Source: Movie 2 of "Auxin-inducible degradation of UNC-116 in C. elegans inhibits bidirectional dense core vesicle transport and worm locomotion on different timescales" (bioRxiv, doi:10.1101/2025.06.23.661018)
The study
The authors tag the kinesin-1 motor subunit UNC-116 with an auxin-inducible degron, so that worms also expressing the plant protein TIR1 should degrade it when given synthetic auxin (K-NAA). They examine cargo transport in a neuron and whole-worm locomotion.

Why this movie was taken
It belongs to the swimming assays in liquid (M9 buffer). Adults were grown for 72 h from synchronised L1 larvae without (-, left, blue labels) or with (+, right, red labels) K-NAA. Rows from top: N2 (wild type); unc-116(deg), tagged but without TIR1; unc-116(rf), apparently the reduced-function mutant rh24sb79; unc-116(deg);sTIR1, apparently the strain called uTIR1 in the text, with TIR1 under the eft-3 promoter. Worms are black binary masks on white, with no fluorescent marker. The wrmTrck plugin prints a worm number and a running body-bend count (b). Filmed at about 16.6 frames per second; clock in min:s, 00:00 to 00:29. Scale bar 1 mm.

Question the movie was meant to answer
How do worms of each strain swim, with and without K-NAA, and do they differ?

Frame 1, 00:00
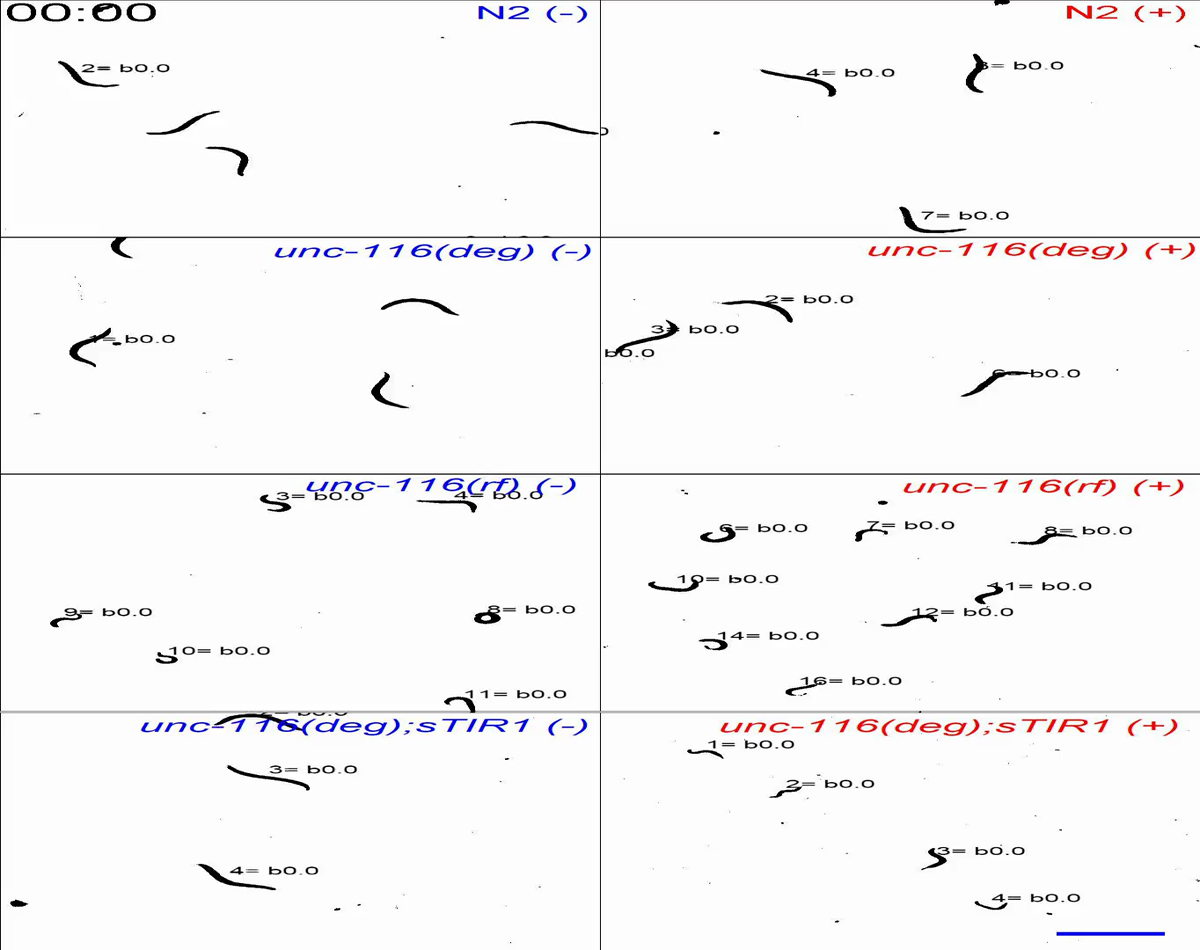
Each worm swims by bending its body alternately to the dorsal and ventral sides. Cholinergic motor neurons excite muscle on one side while GABAergic neurons relax the other, and stretch feedback helps carry the bend along the body. In liquid, healthy adults typically make C-shaped bends at about two cycles per second. Kinesin-1 supports this circuit indirectly, hauling mitochondria and other cargo along microtubules into axons and dendrites. The experiment asks what happens when K-NAA lets TIR1 direct the tagged motor to the proteasome. Because the eft-3 promoter is active in most somatic tissues, any defect need not be purely neuronal.

All bend counts are still zero, so this frame gives posture and growth but not swimming rate. Wild-type and tagged worms without TIR1 are long and gently curved or C-bent with or without K-NAA, so neither tag nor auxin visibly stunts them. The unc-116(rf) worms are shorter in both conditions, and several are hooked or coiled, one into a ring. TIR1 worms are near wild-type length without K-NAA but much smaller with it, evidence that the 72 h exposure has already impaired growth, probably through kinesin-1 loss. Small size could itself alter swimming.

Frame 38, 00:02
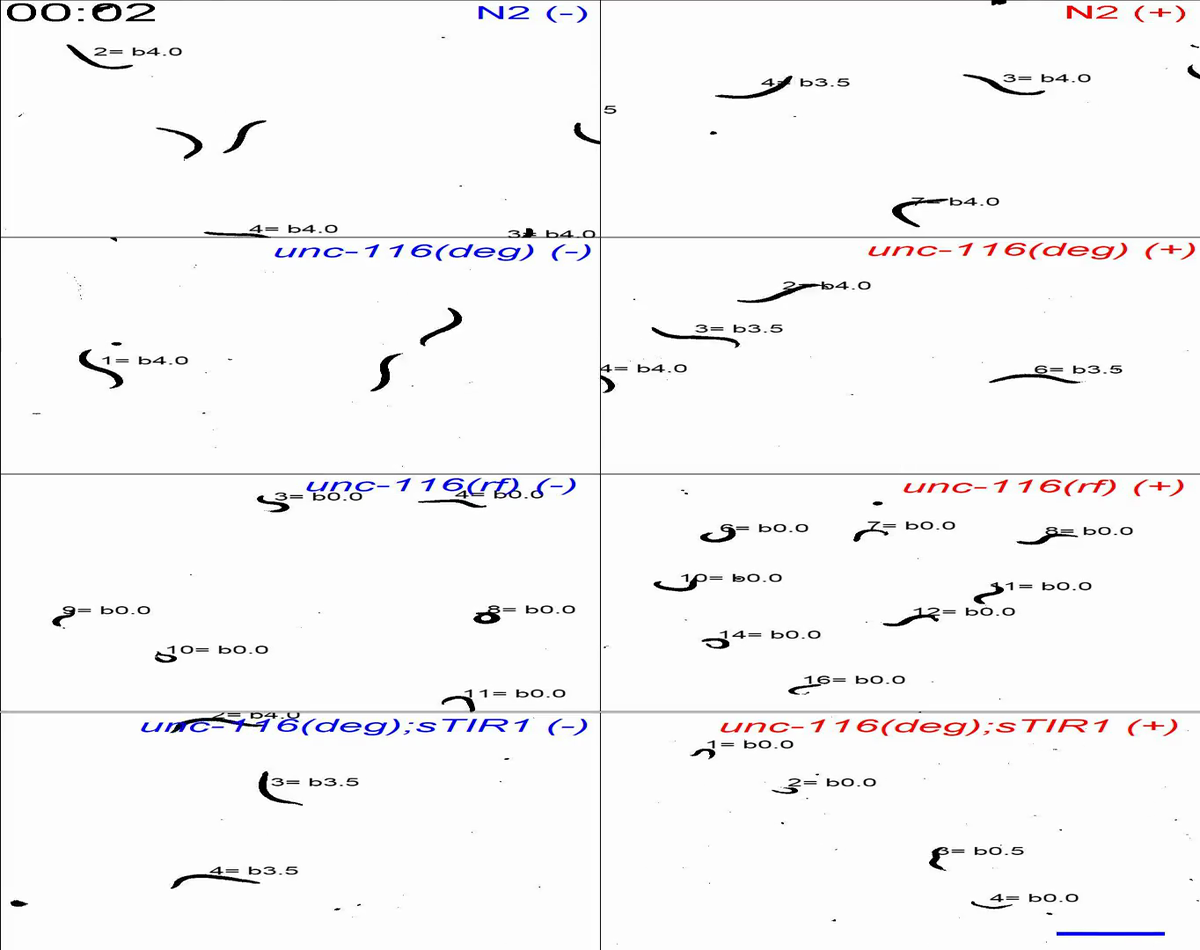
The motor circuit is driving fast, alternating bends in every group expected to have working kinesin-1. In just over two seconds, tracked wild-type and tag-only worms reach 3.5-4 counts with or without K-NAA, reversing curvature repeatedly. TIR1 worms without K-NAA match them, so any auxin-independent degradation is too slight to slow swimming here.

With K-NAA, TIR1 worms do not sustain this rhythm: one scores 0.5 and the rest zero, yet all four slowly change shape. The one that scores unbends from a sharp curve until it is almost straight and starts to kink the other way, taking about two seconds where a control takes a quarter of a second; two others tighten a bend and the shallowest relaxes its dip. Their muscle still contracts, but far too slowly. The unc-116(rf) worms all stay at zero. One untreated animal opens a sharp hook at one end and most others hold their hooks and coils, so reducing kinesin-1 by mutation gives a similar defect, as reported for this mutant elsewhere (PMC11423817).

Small size is now a weaker explanation, since healthy larvae elsewhere thrash vigorously. Poor delivery of synaptic cargo or mitochondria, or abnormal neuronal development, probably contributes, but silhouettes cannot separate nerve from muscle defects.

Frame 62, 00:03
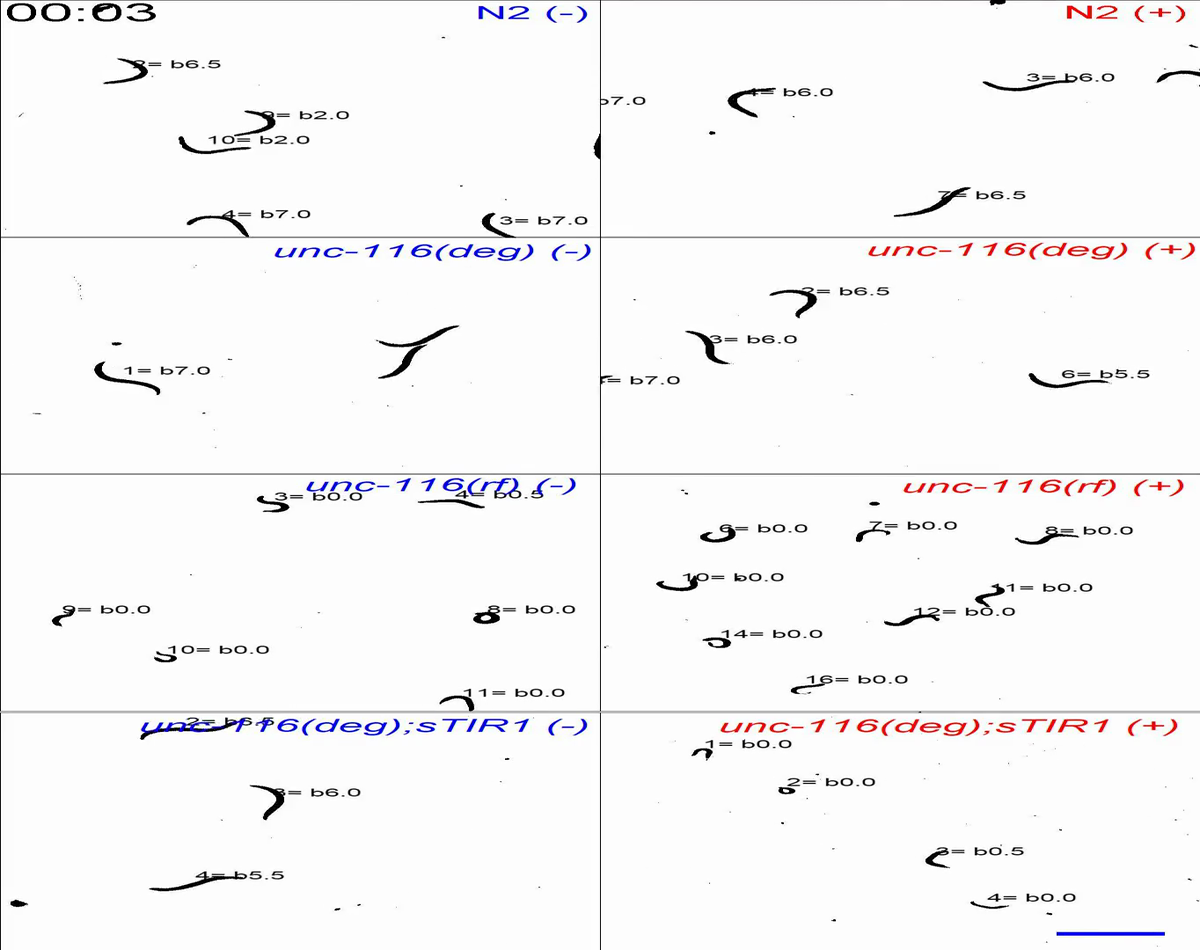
The motor circuit keeps a steady rhythm in worms expected to have working kinesin-1. In about 1.4 s, continuously tracked wild-type and tag-only worms add 2-3 counts with or without K-NAA. One wild-type worm reverses its bend about every quarter second, gaining 0.5 each time, so one count is a full cycle, at about two per second. The two wild-type worms reading 2.0 were only newly numbered; they beat just as fast. TIR1 worms without K-NAA add 2-2.5, overlapping the controls.

TIR1 worms given K-NAA gain no counts, yet one curls into a tight ring, and another completes a slow reversal: straight at about two seconds, it is now a C bent to the side opposite its starting curve. Muscle on both sides can therefore shorten in turn, so the clearer failure is rapid switching, and the body-bend count misses such slow movement. Elsewhere, unc-116 mutant motor neurons have misoriented dendritic microtubules and misplaced synaptic material (PMC3591006), which could weaken that switching, though muscle defects remain possible.

Most unc-116(rf) worms hold their postures. The one reaching 0.5 has gradually flattened the arch it started with, which is relaxation more than a stroke.

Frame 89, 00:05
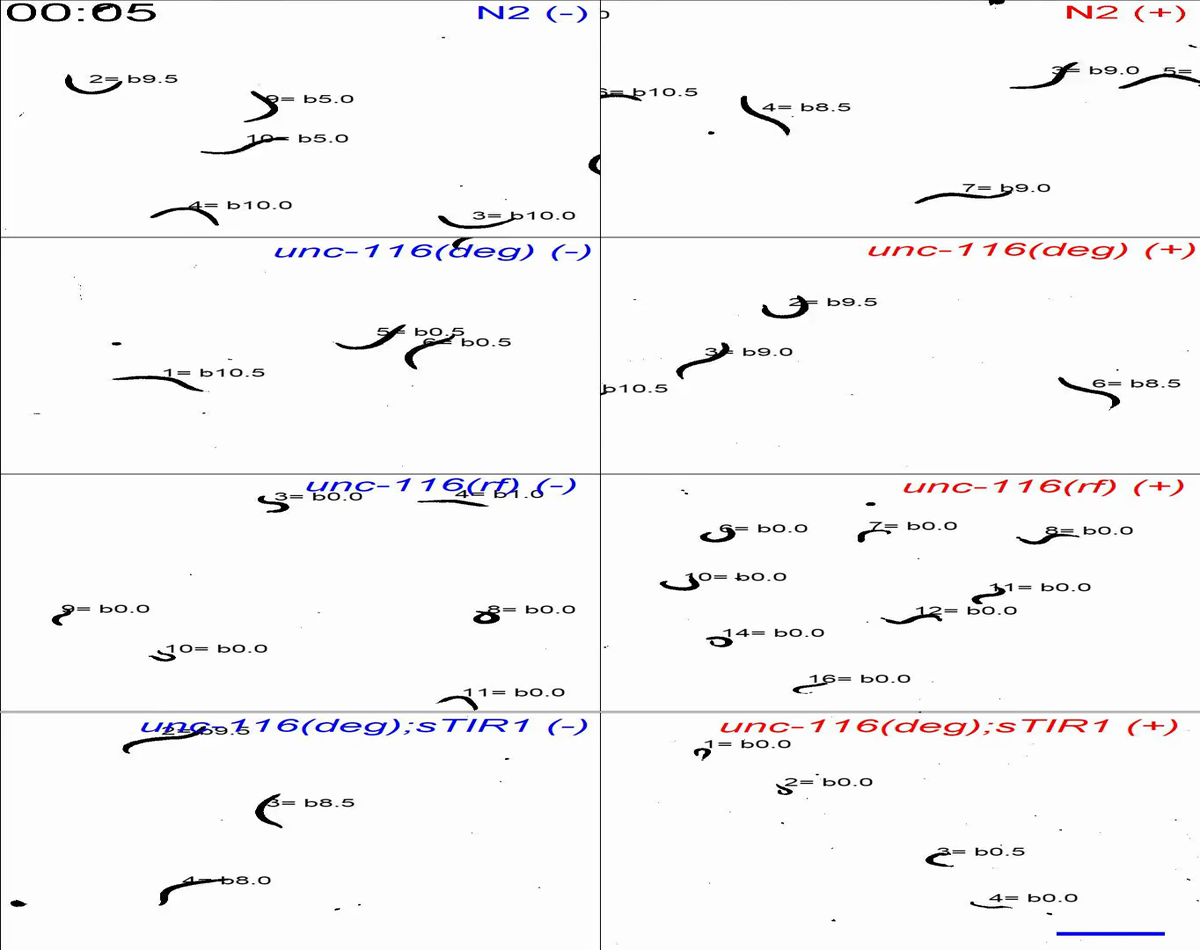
The motor circuit keeps its rhythm without visible fatigue wherever kinesin-1 should be working. In about 1.5 s, continuously tracked wild-type and tag-only worms gain 2.5-3.5 counts with or without K-NAA, again about two cycles per second, and TIR1 worms without K-NAA gain 2.5-3. The two tag-only worms reading 0.5 are not slow: they kept reversing their bends while touching, and wrmTrck gave them new counts once they separated.

K-NAA-treated TIR1 worms gain nothing but keep moving slowly. The ringed one begins to uncurl, another draws its arch into a tight hook, the one that has just reversed deepens its new bend, and the shallowest flattens its dip. Tone thus rises and falls over seconds on either side, while controls complete several cycles.

The unc-116(rf) worms are more static. One treated animal slowly tightens its curve towards a ring, and the untreated worm rising to 1.0 has flattened until it is almost straight, so its count marks a slow loss of bend. Fixed curves in the others could mean sustained contraction on one side or little drive to either; outlines alone cannot distinguish these.

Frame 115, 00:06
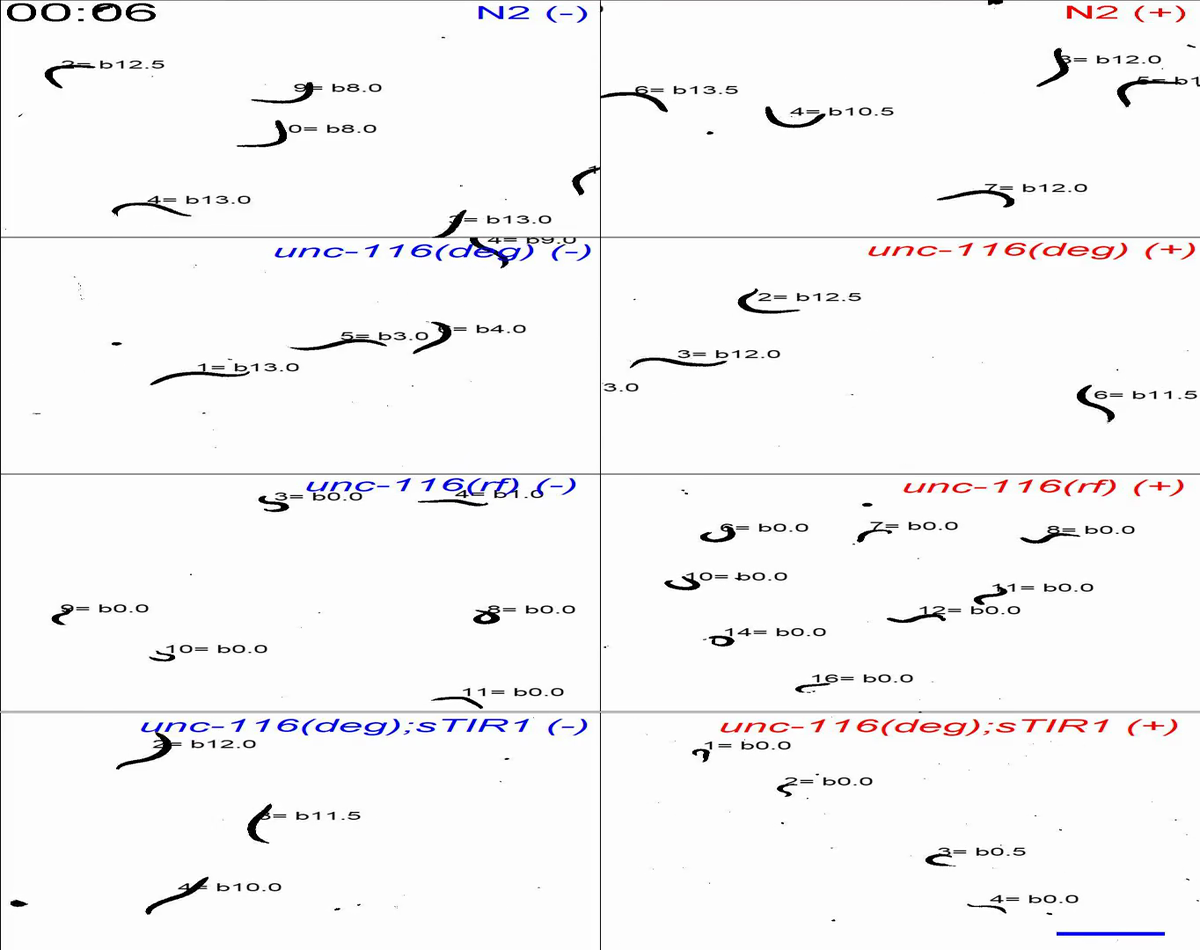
The motor circuit keeps beating steadily wherever kinesin-1 should be working. Over about 1.5 s, tracked untreated wild-type worms each gain 3 counts, K-NAA-treated wild type 2-3, tag-only worms 2.5-3.5 in either condition, and TIR1 worms without K-NAA 2-3. The two tag-only worms that had just been renumbered gain 2.5 and 3.5, confirming that their low totals reflected tracking.

K-NAA-treated TIR1 worms again gain no counts but are not paralysed. The ringed one uncurls into an S as one end begins to bend to the opposite side, the same handover that controls make within a fraction of a second. The shallowest passes from a dip through straight to an arch, a second treated worm reversing slowly. Their circuit can apparently still shift drive between the two sides, but at a crawl and without a score.

Most unc-116(rf) worms hold their curves. One untreated worm slowly flattens its arch, so at least that bend is not a rigid contracture, and a treated one tightens to nearly a ring. Weak or poorly coordinated nerve drive fits both groups, though impaired muscle could also contribute.

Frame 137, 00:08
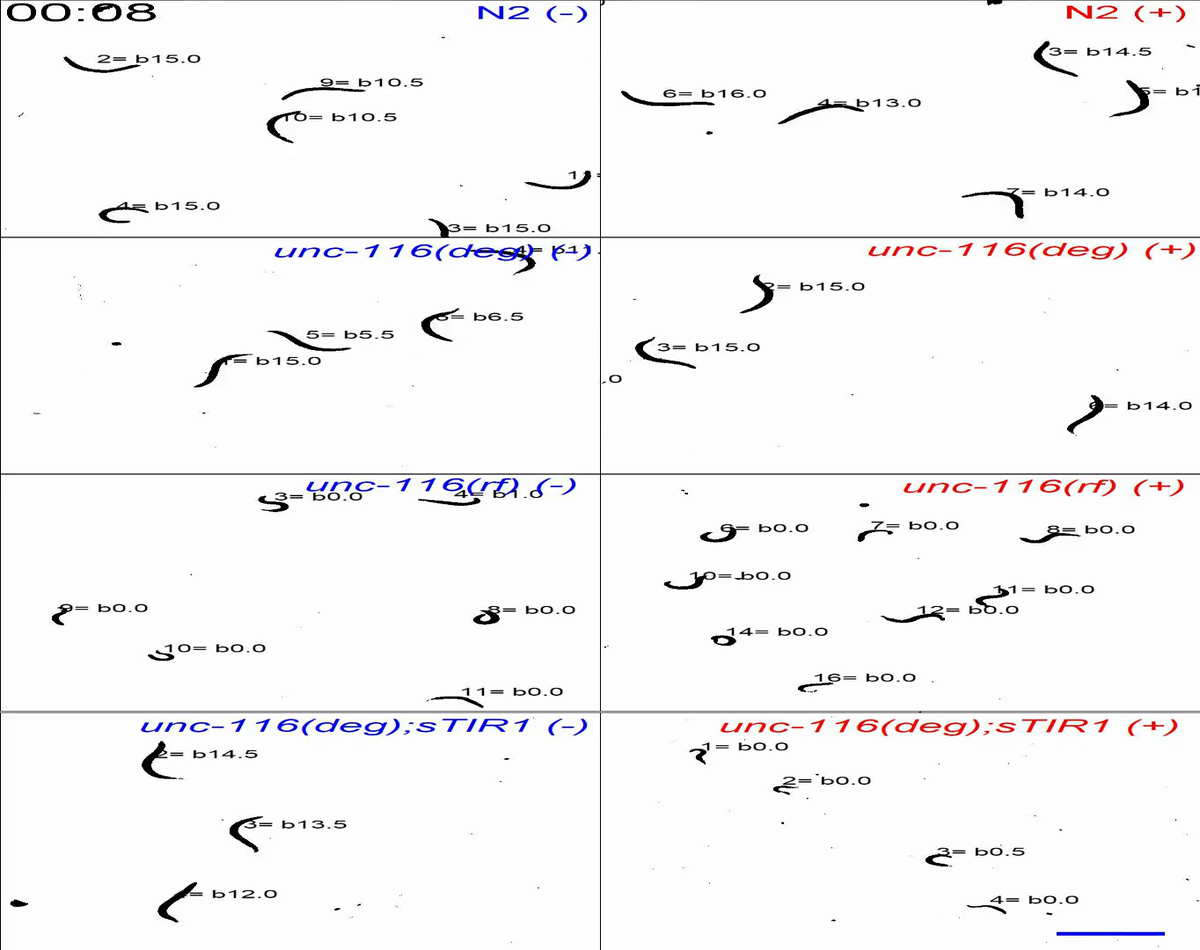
The motor circuit switches each bend progressively along the body wherever kinesin-1 should be working. An untreated wild-type worm and a tag-only worm pass through S shapes between opposite curves, as one end bends the new way while the rest still holds the old bend. Stretch feedback between neighbouring motor neurons probably helps carry this change along. Wild-type, tag-only and untreated TIR1 worms all gain 2-3 counts, and continuously tracked controls now mostly total 14-16 after about eight seconds, a sustained rate just under two cycles per second.

K-NAA-treated TIR1 worms gain nothing, yet one shows the same S-shaped handover in slow motion: the worm that was ringed at three seconds has carried a new bend along its body and is now hooked to the opposite side, about five seconds later. A second treated worm opens its hook and enters an S. Bend propagation is therefore not abolished in these animals; it is roughly twenty times too slow. Elsewhere, worms lacking GABA transmission also swim slowly and uncoordinatedly (PMC7986531), so weak cross-inhibition is one possible contributor.

The unc-116(rf) worms stay closer to fixed, though the nearly straight untreated one starts to bend opposite to its original arch and one treated worm opens its curve. Nerve and muscle defects both remain possible.

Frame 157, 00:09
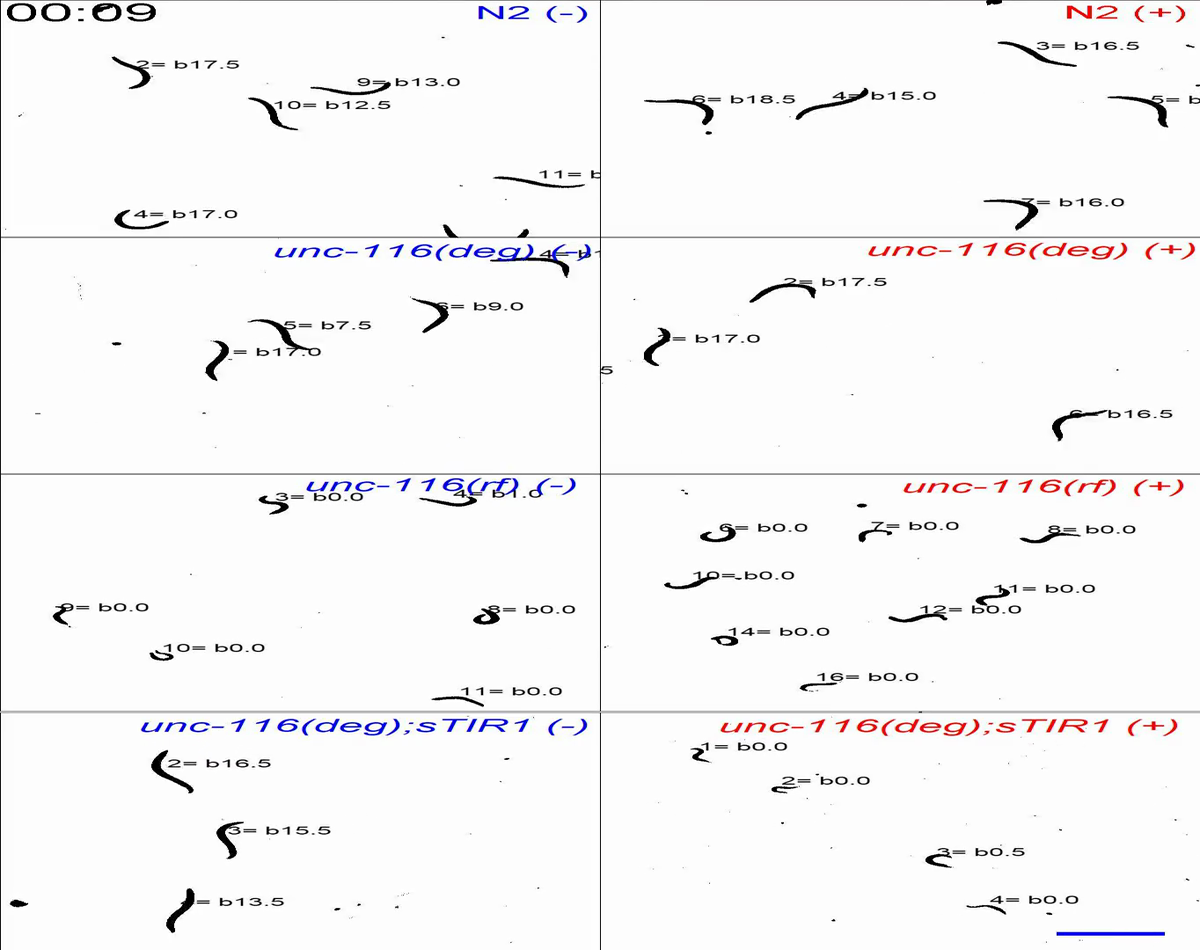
The motor circuit keeps its steady alternation, and the totals now hint that TIR1 worms without K-NAA swim slightly slower than controls. Over roughly 1.2 s, tracked wild-type and tag-only worms gain 2-2.5 counts in either condition, while untreated TIR1 worms gain 1.5-2. Controls tracked since the start total 15-18.5, but the three TIR1 worms total 13.5, 15.5 and 16.5. They still make deep, alternating bends. Auxin-independent degradation, documented for degron-tagged proteins with eft-3-driven TIR1 (PMC7252403), could cause this, but so could variation among three animals.

K-NAA-treated TIR1 worms gain nothing. One moves from its hook into a clear S, half-way to the opposite bend, while the worm that has just switched sides holds its new hook. Among the unc-116(rf) worms, an untreated animal that had been a closed ring starts to let one end out, one treated animal opens its hook into a shallow curve, and the formerly straight untreated one deepens its bend on the side opposite its starting arch. Their muscles can therefore still change length, probably under weak drive, but each shift takes seconds. The other mutants stay almost fixed.

